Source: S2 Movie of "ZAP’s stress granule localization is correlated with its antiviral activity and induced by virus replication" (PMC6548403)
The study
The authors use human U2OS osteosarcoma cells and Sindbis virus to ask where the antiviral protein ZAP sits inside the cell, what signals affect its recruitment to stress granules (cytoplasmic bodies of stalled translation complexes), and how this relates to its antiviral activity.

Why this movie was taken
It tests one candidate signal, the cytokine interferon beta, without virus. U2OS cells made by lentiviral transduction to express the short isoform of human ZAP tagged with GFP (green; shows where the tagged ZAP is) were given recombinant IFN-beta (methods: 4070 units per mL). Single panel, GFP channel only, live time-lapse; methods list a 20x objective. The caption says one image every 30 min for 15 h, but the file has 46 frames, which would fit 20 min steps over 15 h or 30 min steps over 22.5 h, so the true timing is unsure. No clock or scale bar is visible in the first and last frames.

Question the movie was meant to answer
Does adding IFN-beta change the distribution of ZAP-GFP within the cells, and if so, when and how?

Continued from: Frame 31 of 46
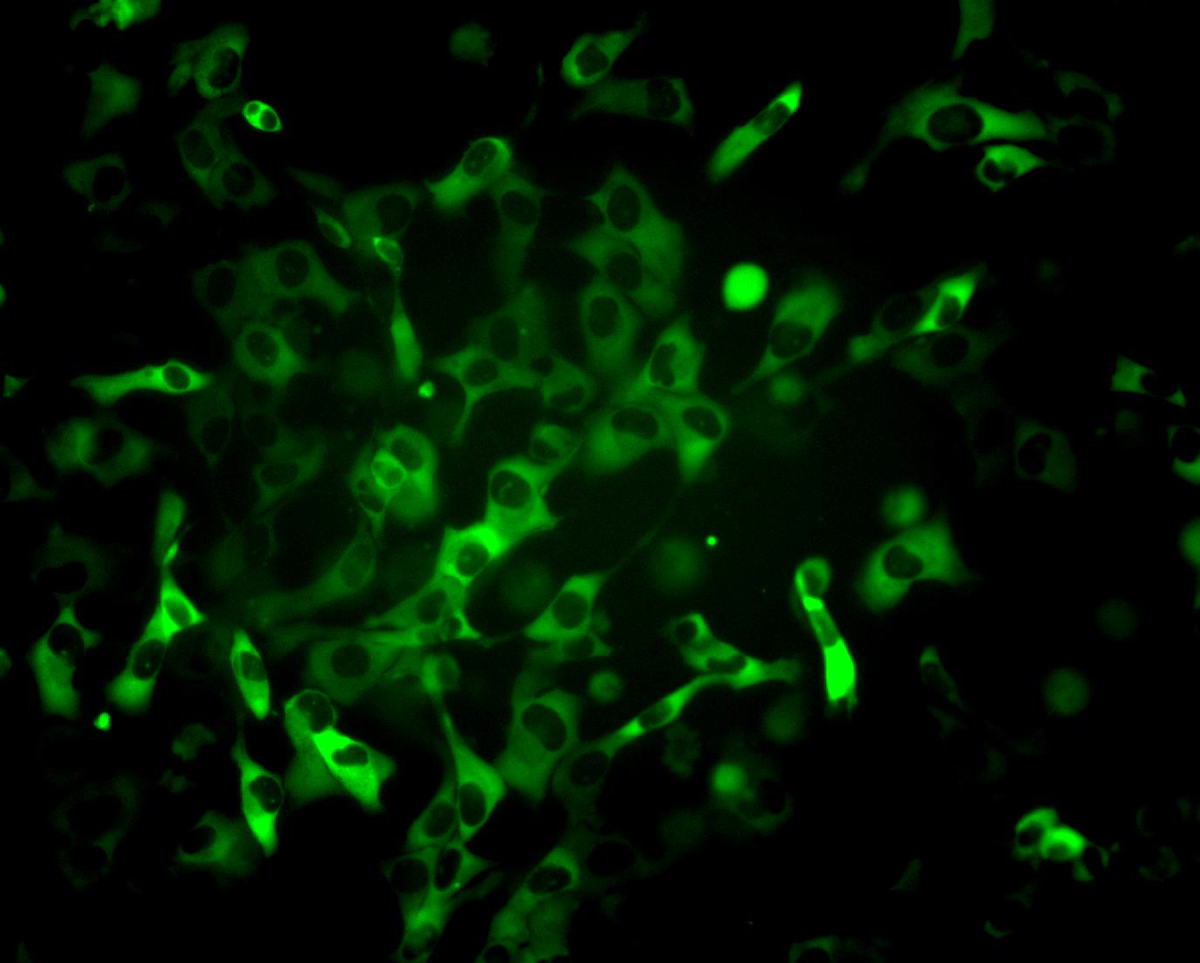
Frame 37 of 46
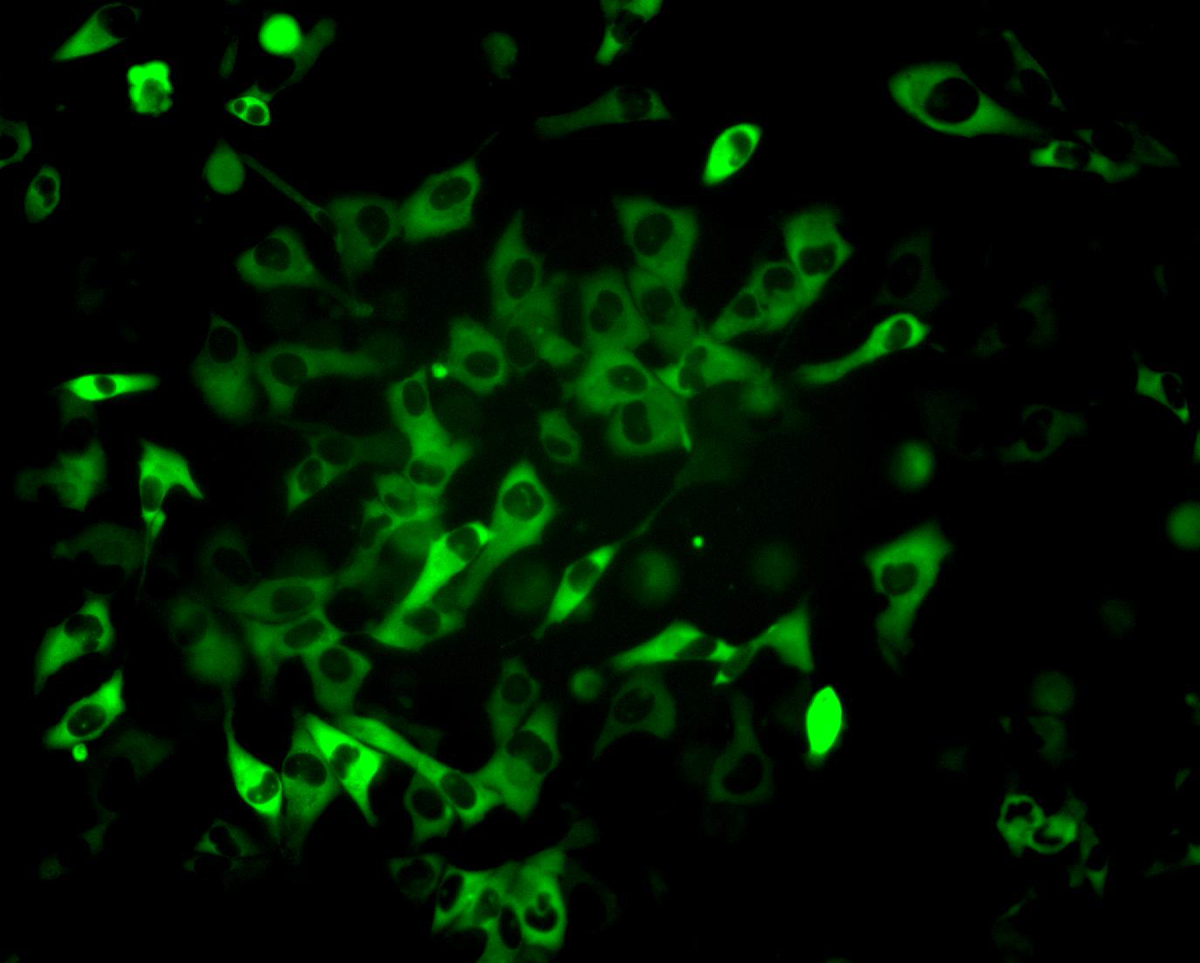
ZAP-GFP is still dispersed in the cytosol at roughly 12 to 18 hours of interferon, with no spread of stress granules. The cells' machinery for death and division moves the protein around far more than this signal does.

The bright ball near the centre was indeed mitotic. It splits into two, and its daughters regain ZAP-excluding nuclei and flatten among their neighbours within a few frames. ZAP leaves no lasting clumps behind, so division itself does not seed granules.

A spindle-shaped cell in the left cluster, nucleus clear at first, abruptly becomes knobby, then turns into a dim, blurred ball. This repeats the bleb-then-detach sequence, probably apoptosis, in which actomyosin pressure pushes ZAP-filled cytosol into blebs. A cell at the upper left has just become knobby too; the smooth ball near it could be mitotic or detaching.

Just above the spindle cell's site, two cells pull apart, leaving a thin tether. The brightest cell shortens into a compact lens whose nucleus is masked. Without a control, none of this can be credited to interferon.

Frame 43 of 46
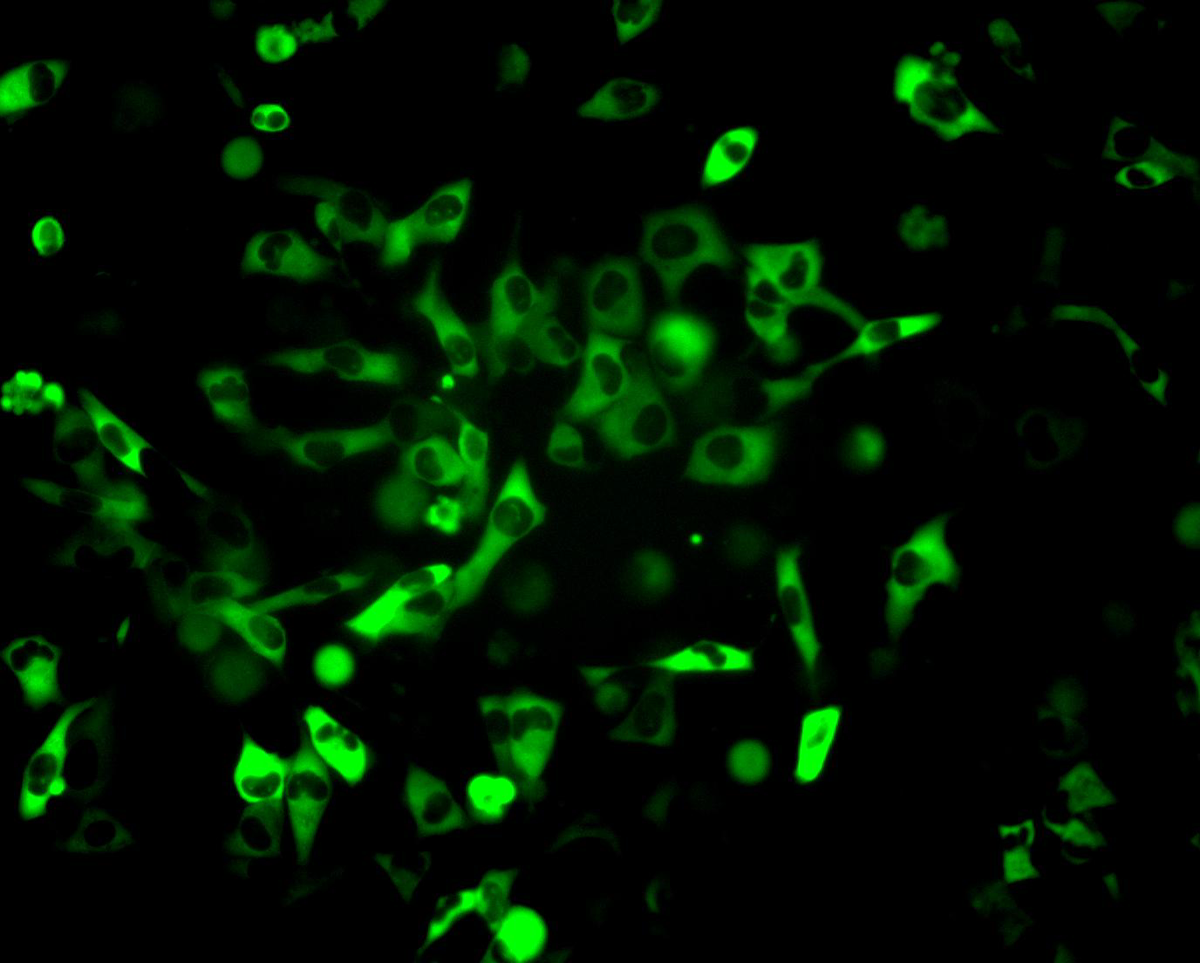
ZAP-GFP remains cytosolic at roughly 14 to 21 hours of interferon, and the spread cells keep smooth signal around dark nuclei. New bright knobs appear only in contracting cells, as expected if blebs fill with soluble ZAP.

A central cell turns knobby, compacts, then becomes a blurred ball, and a left-edge spindle blebs within the last frame. The knobby upper-left cell breaks up and fades. This looks like apoptosis. Interferon can sensitise other cells to TRAIL, but light damage or overexpression could also explain it. At the upper right, a dim cell collapses into separate knobs that come to lie against the large cell there; they are much dimmer than that cell's cytosol, so they are probably not its own blebs. Its own edge contracts and its nucleus still excludes ZAP.

Two smooth balls at the upper left stay round for about two to three hours, where earlier mitotic cells took one to three frames; one now shows a dark centre. Arrested mitosis or detachment are both possible. Balls at the lower left and bottom remain undecided.

In the lower-left cluster, nuclei become indented and two-lobed, with ZAP filling the cleft. Survivors still migrate: one central cell spreads, a left-hand cell sheds a fragment, and the brightest cell's nucleus reappears.

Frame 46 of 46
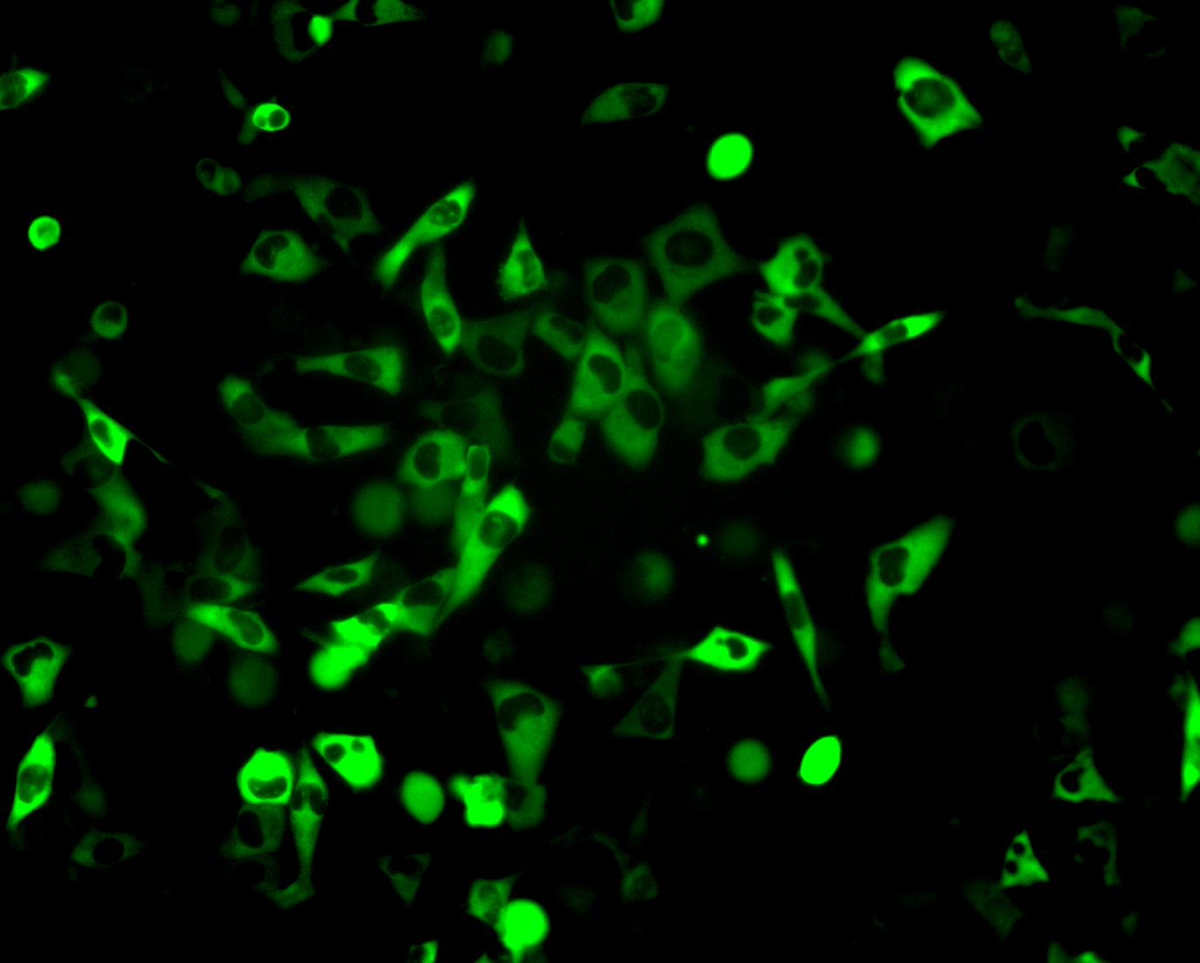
ZAP-GFP ends the movie cytosolic, after about 15 to 22.5 hours of interferon: spread cells still show smooth signal around dark nuclei, with no wave of granules. One central cell shortens and turns grainy in the last frame, probably early blebbing. Interferon alone therefore did not visibly relocate tagged ZAP, although this view cannot exclude very small granules, confirm that the cells responded to interferon, or show that they can form stress granules.

The large upper-right cell survives. The dim knobs lying against it are gone, and it is left more compact, with more haze over its nucleus, probably because thicker cytoplasm now lies above it; slight nuclear entry of ZAP is possible. Two left-edge cells and the knobby central one instead end as dim balls, consistent with death.

The two long-rounded upper-left balls part ways. The brighter one re-forms a single ZAP-free centre and flattens without splitting, which fits slippage out of a stalled mitosis, or rounding that was never mitotic. The other gives way to two small rounded cells, at least one with a ZAP-free nucleus, so it probably divided late. The bottom ball stays round.

Two more cells, at the upper right of centre and the lower centre, round up and fill evenly, perhaps entering mitosis; the brightest cell also compacts, cause unclear.

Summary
ZAP's short isoform is a soluble cytosolic sensor. From other work, it binds CpG-rich viral RNA, and it can join stress granules when translation initiation stalls. Interferon beta instead acts through JAK-STAT and gene expression, over hours. Here the tagged ZAP starts smooth in the cytoplasm and largely outside nuclei (frame 1), and it stays so at about 3-4.5 h (frame 10), 8-12 h (frame 25), 12-18 h (frame 37) and 15-22.5 h (frame 46); the ranges reflect the uncertain interval.

The cells themselves change much more. They migrate, stretch and pull out long processes. Some divide: ZAP fills the rounded cell, probably as the nuclear envelope opens, and is excluded again from the daughters' nuclei. Others contract and bleb, and many of these become blurred balls, probably dying and detaching. By the end the layer is sparser, with more spindle-shaped cells, several with indented or two-lobed nuclei, and some rounded cells no longer divide promptly. Bright knobs and balls fit soluble ZAP following cell shape and thickness. Without untreated cells, none of this can be credited to interferon.

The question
No redistribution is visible. Spread cells keep diffuse ZAP around dark nuclei in frames 1, 10, 25, 37 and 46, with no wave of granules at any time between; small bright spots per area of cell interior show no sustained rise. The clumps in frame 1 predate any likely response and soon vanish; later knobs belong to contracting cells, as in the upper-left cell of frame 37.

The movie answers the question partly. It is clear that interferon alone caused no obvious, widespread move of this tagged short isoform. It cannot exclude very small, faint or brief granules at this magnification and interval. It also does not show that these cells sensed interferon or can form granules; interferon-stimulated gene induction and an arsenite control would establish those points.

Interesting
1. The layer thins and survivors elongate (compare frames 1, 25 and 46). ZAP-GFP-positive area in the central field falls from about 58% to 42% to 26%. Interferon toxicity, light damage, ZAP overexpression, cell rounding or dispersal could explain it; the dimmest cells may also drop below the display's black level. I am confident of the change, not the cause. Untreated, unlit and GFP-only controls, with a caspase reporter, would separate these.

2. Rounding lasts longer late in the movie, and nuclei become lobed. Dividing cells up to frame 33 stay round for one to three frames; two upper-left cells stay round and evenly filled for six (frames 37-42) and eight (frames 37-44). The first flattens around a single nucleus, and the second probably divides. Meanwhile nuclei in the lower-left cluster go from oval (frame 22) to two-lobed (frames 40-46). Mitotic delay and slippage would fit, perhaps from light damage, which prolongs mitosis in other human cells (PMC10620154); rounding without mitosis is possible. I am sure of the durations, not that all were mitotic. A chromatin marker and a lower light dose, with and without interferon, would test it.

3. Faint spots persist inside some nuclei from frame 1. They may be a small nuclear pool of ZAP, perhaps at nucleoli, or cytoplasm above or below the nucleus. I am unsure. Confocal imaging with a nucleolar marker, with and without the export inhibitor leptomycin B, would tell.

